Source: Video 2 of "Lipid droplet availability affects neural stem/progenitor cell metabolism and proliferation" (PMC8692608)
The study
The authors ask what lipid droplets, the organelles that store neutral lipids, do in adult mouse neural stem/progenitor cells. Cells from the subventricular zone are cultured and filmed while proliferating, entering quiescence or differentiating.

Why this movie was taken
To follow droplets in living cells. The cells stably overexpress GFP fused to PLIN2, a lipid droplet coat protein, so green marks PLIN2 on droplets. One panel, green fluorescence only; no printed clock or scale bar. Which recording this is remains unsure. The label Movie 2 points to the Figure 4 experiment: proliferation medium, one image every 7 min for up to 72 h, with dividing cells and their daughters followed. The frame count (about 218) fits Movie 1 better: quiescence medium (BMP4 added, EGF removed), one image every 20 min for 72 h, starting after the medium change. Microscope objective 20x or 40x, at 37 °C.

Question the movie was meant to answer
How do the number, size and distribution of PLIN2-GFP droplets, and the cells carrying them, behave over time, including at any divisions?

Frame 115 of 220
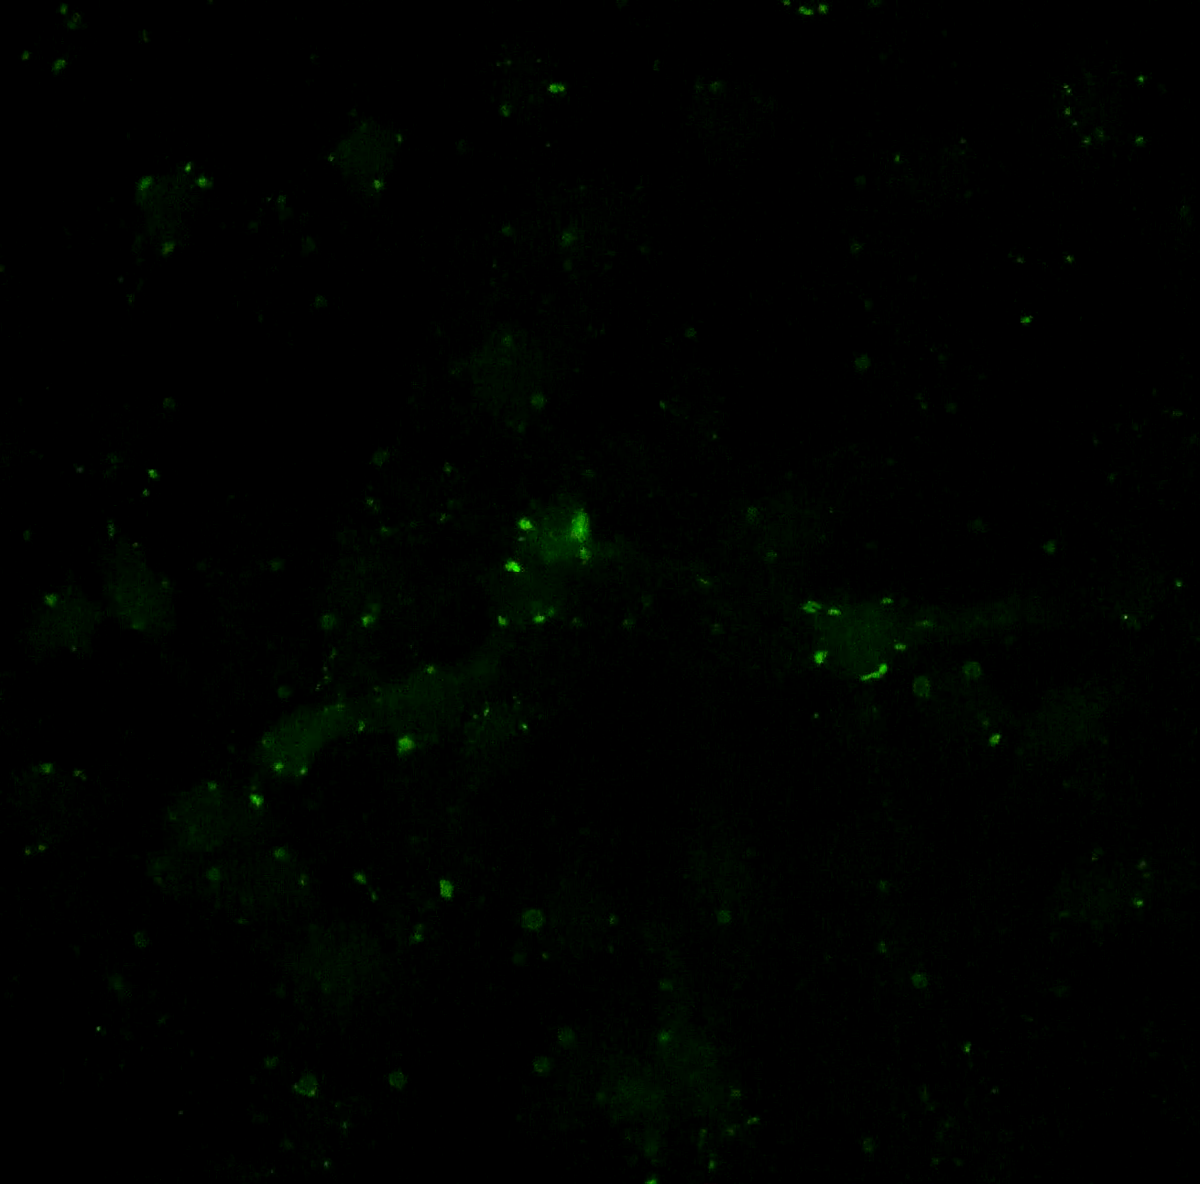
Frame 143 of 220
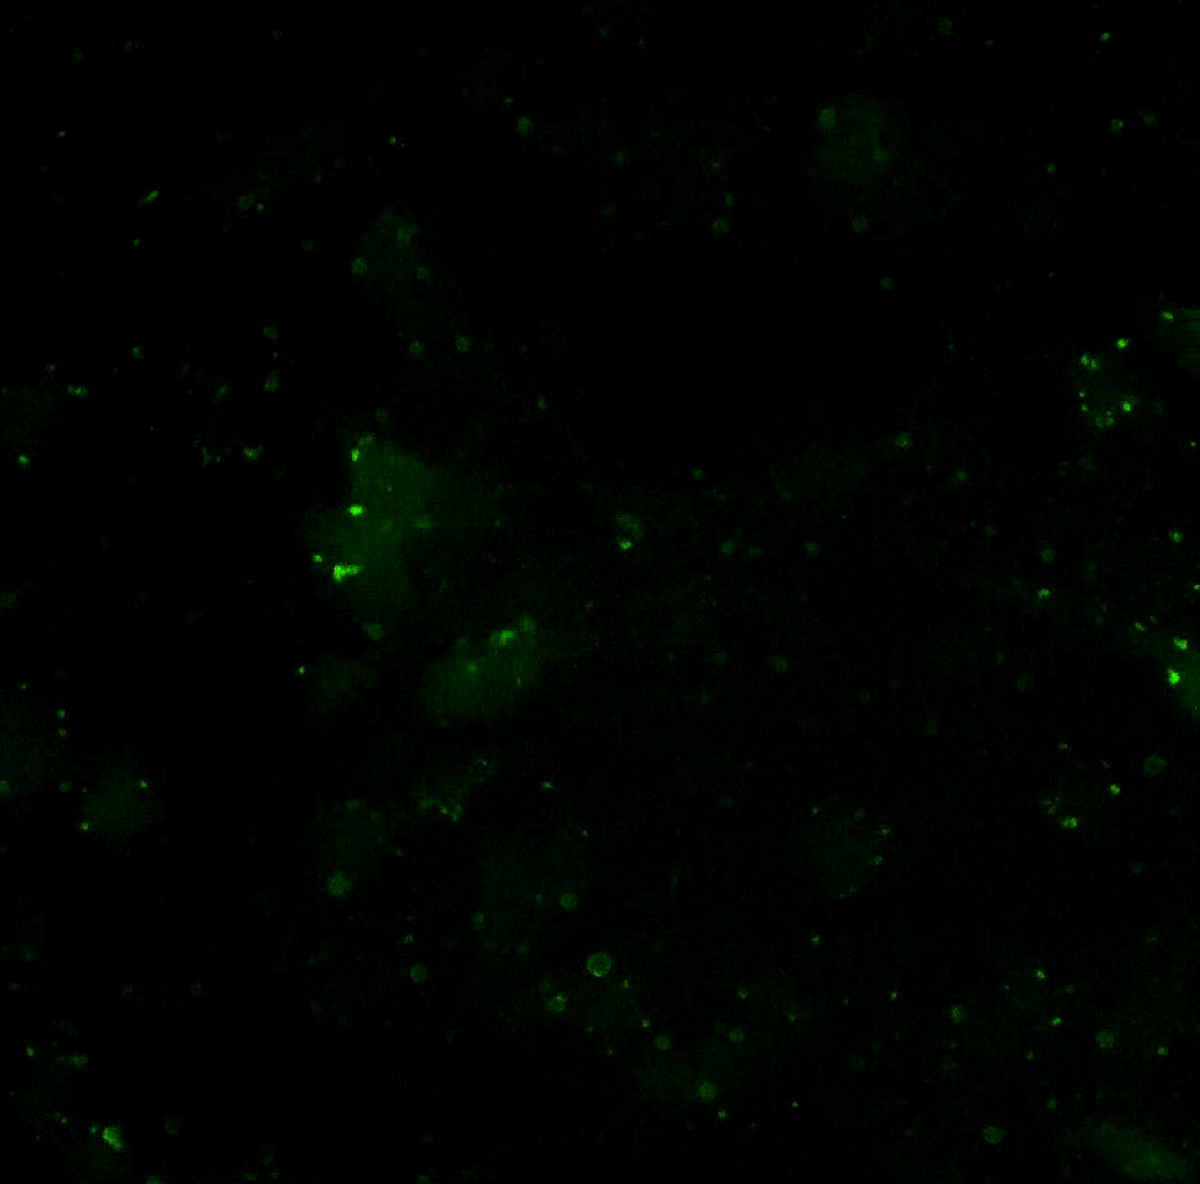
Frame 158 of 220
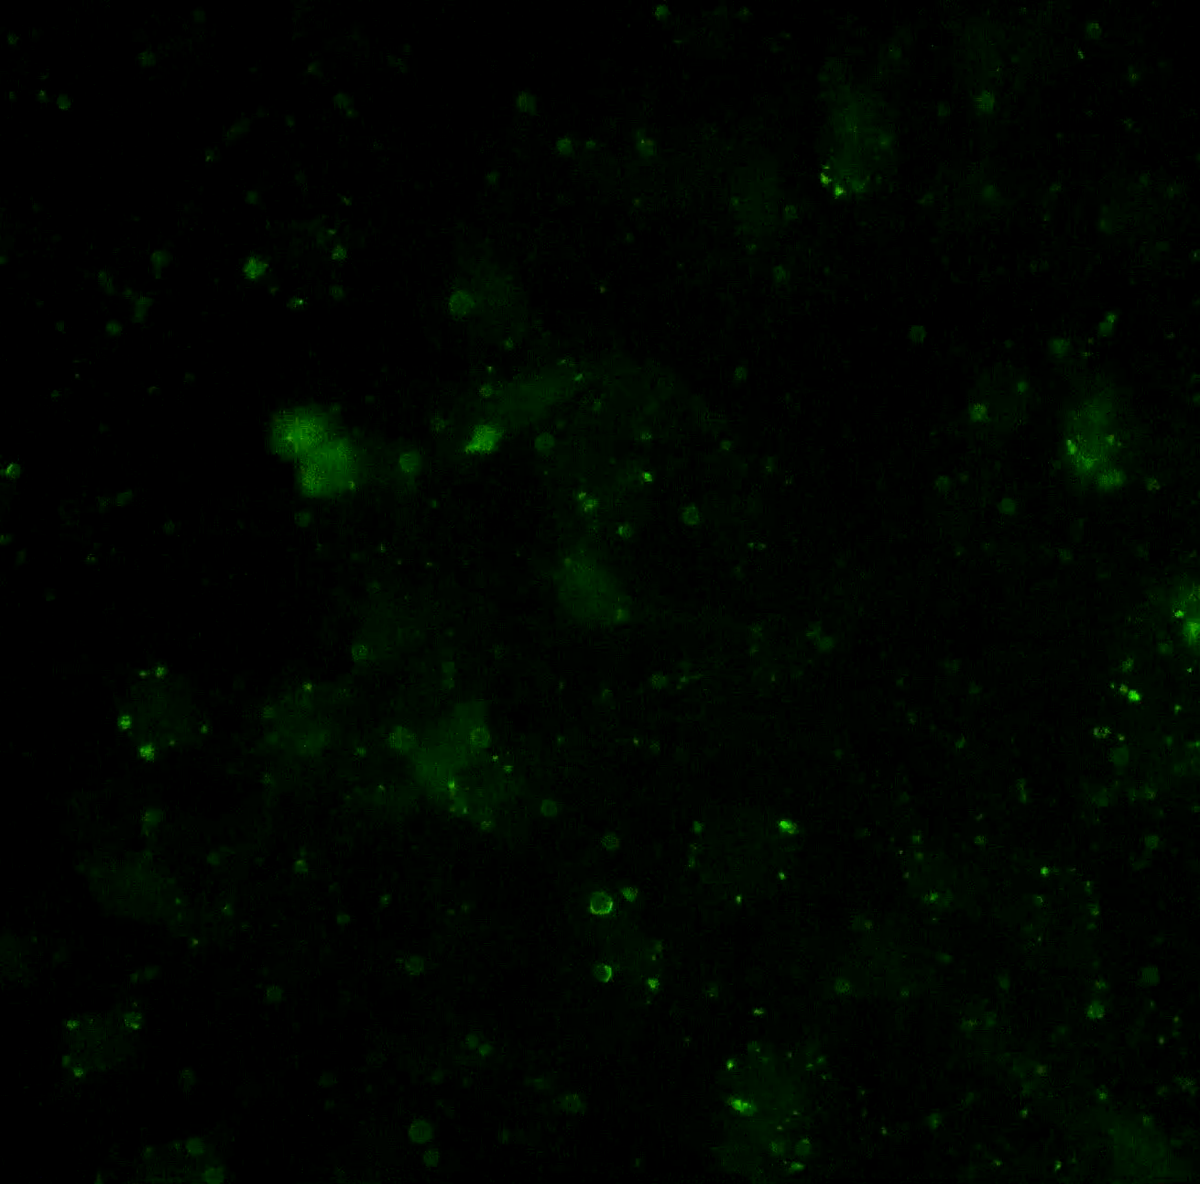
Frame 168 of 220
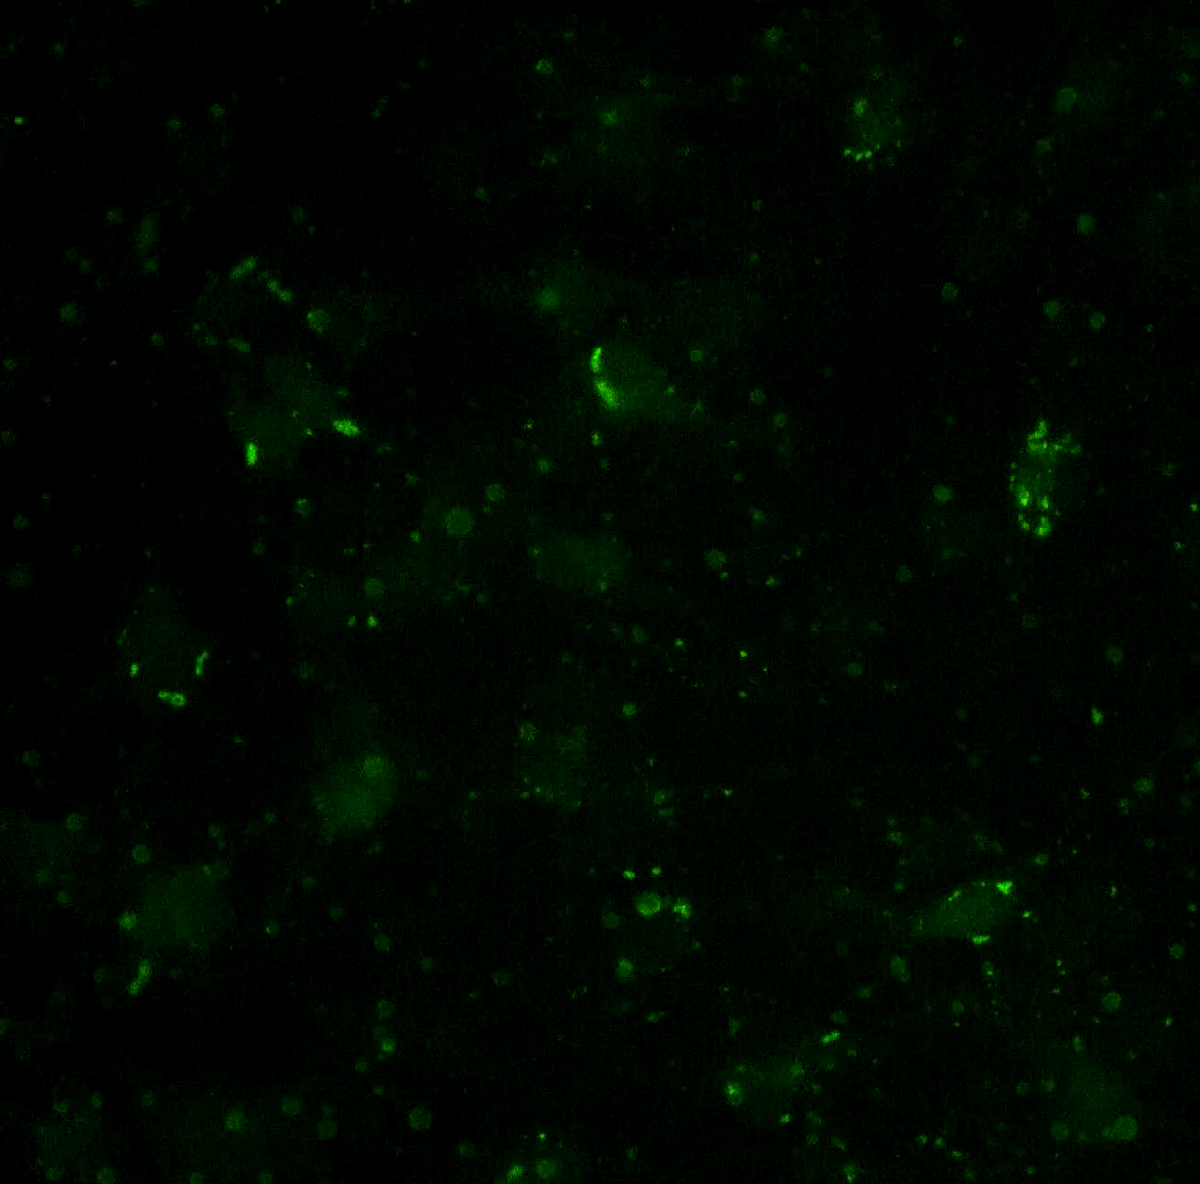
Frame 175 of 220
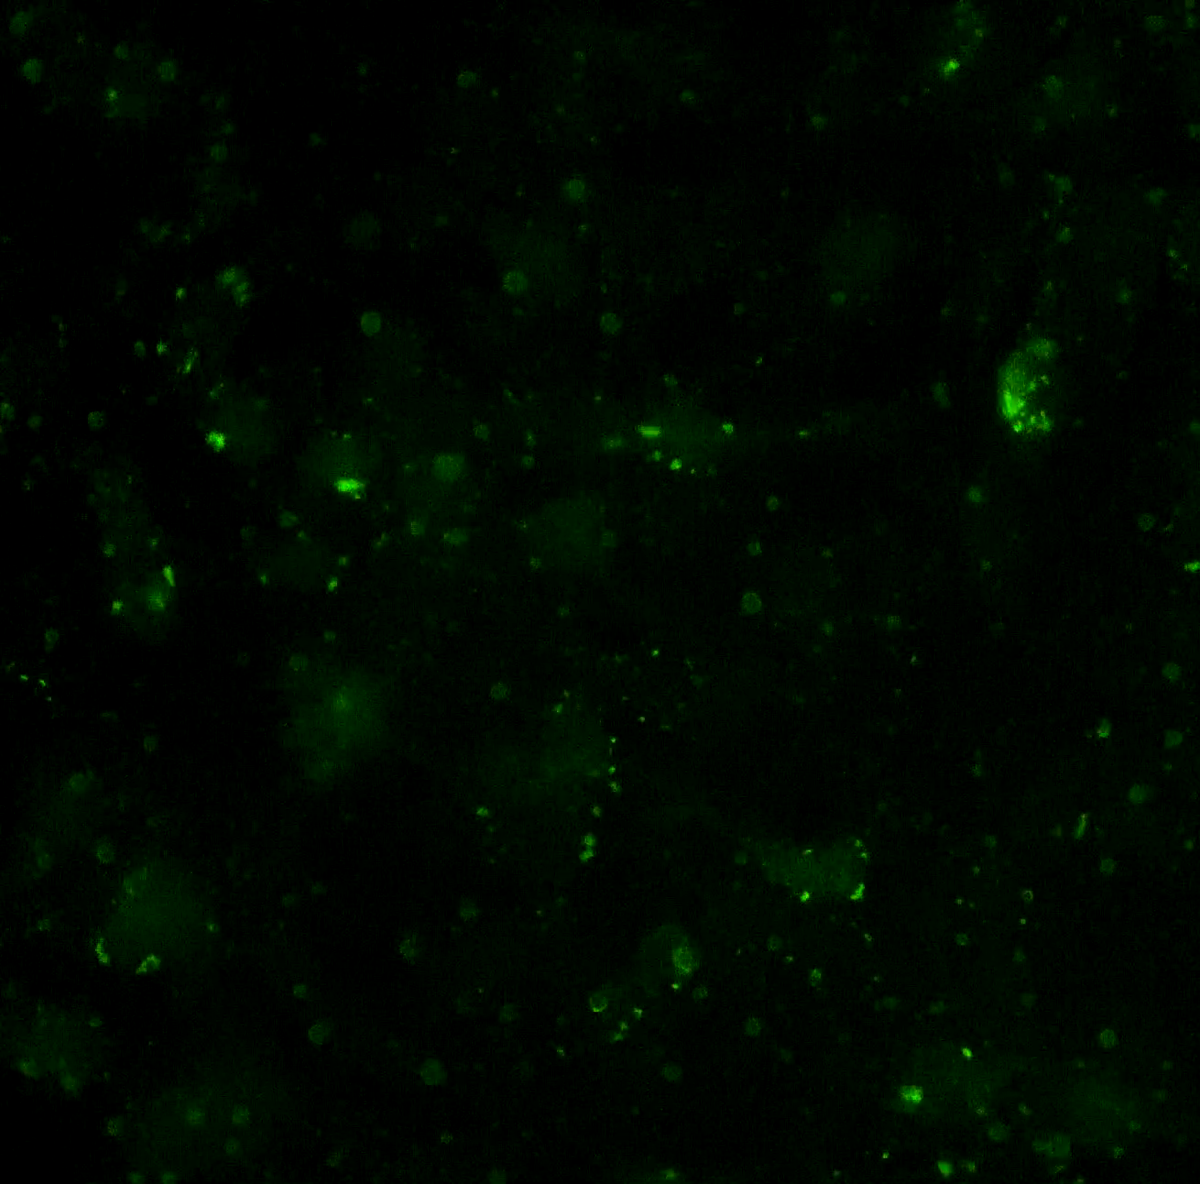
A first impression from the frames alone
A second population of uniform, dim PLIN2-bearing discs and rings builds up beside the bright droplets. Seen: from about frame 90, and strongly after 140, the field fills with dim, round, disc- or ring-like objects. They are larger than the bright spots, fairly similar in size, and scattered singly rather than packed around a nucleus. Sharp small droplets lie nearby in the same frames, so whole-field focus drift alone does not explain them. The background describes only droplets inside cells. Candidates are large droplets whose coat is resolved as a shell in thin, dim cells, ordinary droplets in a second layer out of focus, or PLIN2-bearing vesicles or fragments shed by cells. Inference: if they are real large droplets, the culture is gaining a distinct storage state. If they are shed, cells are exporting coat protein or droplets.

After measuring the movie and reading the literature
Dim rings are large lipid droplets, already reported
The dim green discs and rings that fill the later part of this movie are most likely enlarged fat droplets inside flat neural stem cells entering quiescence, a change the source paper already shows, measures and checks with a fat dye.

What cannot be tested comes first: this movie has no brightfield, lipid dye, membrane marker or focal series, so no disc in it can be identified from the file alone. Identity rests on the paper's own stills from the same experiment.

The reader saw something real. Neural stem cells carrying a green tag on the droplet coat protein PLIN2 start with sharp bright spots. From about frame 90 larger, dimmer discs accumulate, many of them rings. The median per frame goes from about 2 before frame 90 to 71 in frames 201-220, while compact bright spots rise less than twofold. Early clipping hides dim signal, but stretched early frames show no comparable field.

Are they blurred small droplets? Refocusing should turn discs into bright points with the same total light. Only 4 of 49 disc tracks do this, and 1 of 71 compact tracks does the reverse. All 49 discs carry more light than the median compact track, but only 23 exceed its 90th percentile, and faint blurred spots would escape detection. Measurements on the other side: radius wobbles across the field together, radius and peak vary inversely, radius varies more within tracks than between them, and 30 of 49 tracks contain some compact detection, some being visible swaps to a neighbour. A minority of blurred droplets is likely.

The stills are stronger. At 72 h in Fig. 2f, by eye, 13 of 14 larger green discs or rings coincide with a refractile body in brightfield. In sparse wells 5 of 5 do, two of them away from nuclei and over cell sheet. The authors state that the large rings were confirmed as droplets with a lipid dye and show one cell; its rings are clustered, so scattered discs rest on the brightfield match. Diameter is plotted as increased at 48 and 72 h, and untagged quiescent cells also have large droplets. Shedding is therefore unlikely, although haze around discs in the movie is no different from random places.

The other file announces 7-minute imaging of asymmetric divisions, and Fig. 4 shows no such discs, so labels appear swapped and this is inferred to be the 20-minute quiescence series. The proliferation movie is only a weak negative control.

The observation is confirmed and the large-droplet candidate supported at about 90%. A distinct storage state is not shown: counts fall smoothly with radius. Why droplets enlarge is untested. The source paper already reports the finding, and a later paper from the group restates it; only a finer count over time from one field is added.

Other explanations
(1) Small droplets defocused in another cell layer: about 7% as the main cause, a minority contribution likely. For: within disc tracks radius and peak vary inversely (Spearman -0.42), the frame-wide radius wobble exceeds chance (SD 0.87 versus 0.51), within-track radius SD (1.6 px) exceeds between-track SD (1.3 px), 30 of 49 disc tracks include at least one compact detection and 13 of 49 a compact one 1.5x brighter, and some hazy cells carry blurred spots. Against: only 4 of 49 keep their signal when compact; the montage of the ten longest tracks shows compact starts that are swaps to a neighbouring spot (rows 3 and 8); refractile partners 13 of 14. (2) Extracellular PLIN2 vesicles or shed fragments: about 2%. For: isolated positions; haze around discs equals random positions (9 versus 8), so the movie cannot place them in or out of cells. Against: refractile bodies over cell sheet, lipid-filled rings in a cell, one disc travelling with a dim cell body in frames 130-139. (3) Display or compression artefact: below 1%; objects persist for many frames. (4) PLIN2-GFP overexpression enlarging droplets: may contribute, but large droplets also occur in untagged cells (Fig. 2b,d).

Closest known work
PMC8692608 (opened; source): same cells, reporter and rings, same size increase, lipid-dye identity. Left as new: only a denser time course of disc counts from one field. PMC11213871 (opened; same lab's tdTom-Plin2 mouse): reporter-positive rings of various sizes in the ventricle wall confirmed as droplets by PLIN2 staining; restates that droplet number and size change on entering quiescence; differs in endogenous tag and mostly tissue. Not opened, search openings only: PMC11151745 (BMP4-induced quiescent neural stem cells); PMC9500548 and PMC13710739 (droplet secretion in mammary epithelium, extracellular PLIN2 in adipocyte maturation), leads for the shedding rival in other cell types.

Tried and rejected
A first tracking script produced no output or saved file, probably timing out; replaced by a faster one. Detection-level signal comparison (58% of discs above the spots' 90th percentile) was weakened by the track-level one (23 of 49), so I no longer claim that most discs cannot be blurred spots on signal alone. Track radius stability did not separate fixed-size discs. Haze around discs did not discriminate inside from outside cells. No physical size was assigned because the movie has no scale bar. The exact Fig. 2f field was not matched to movie frames.

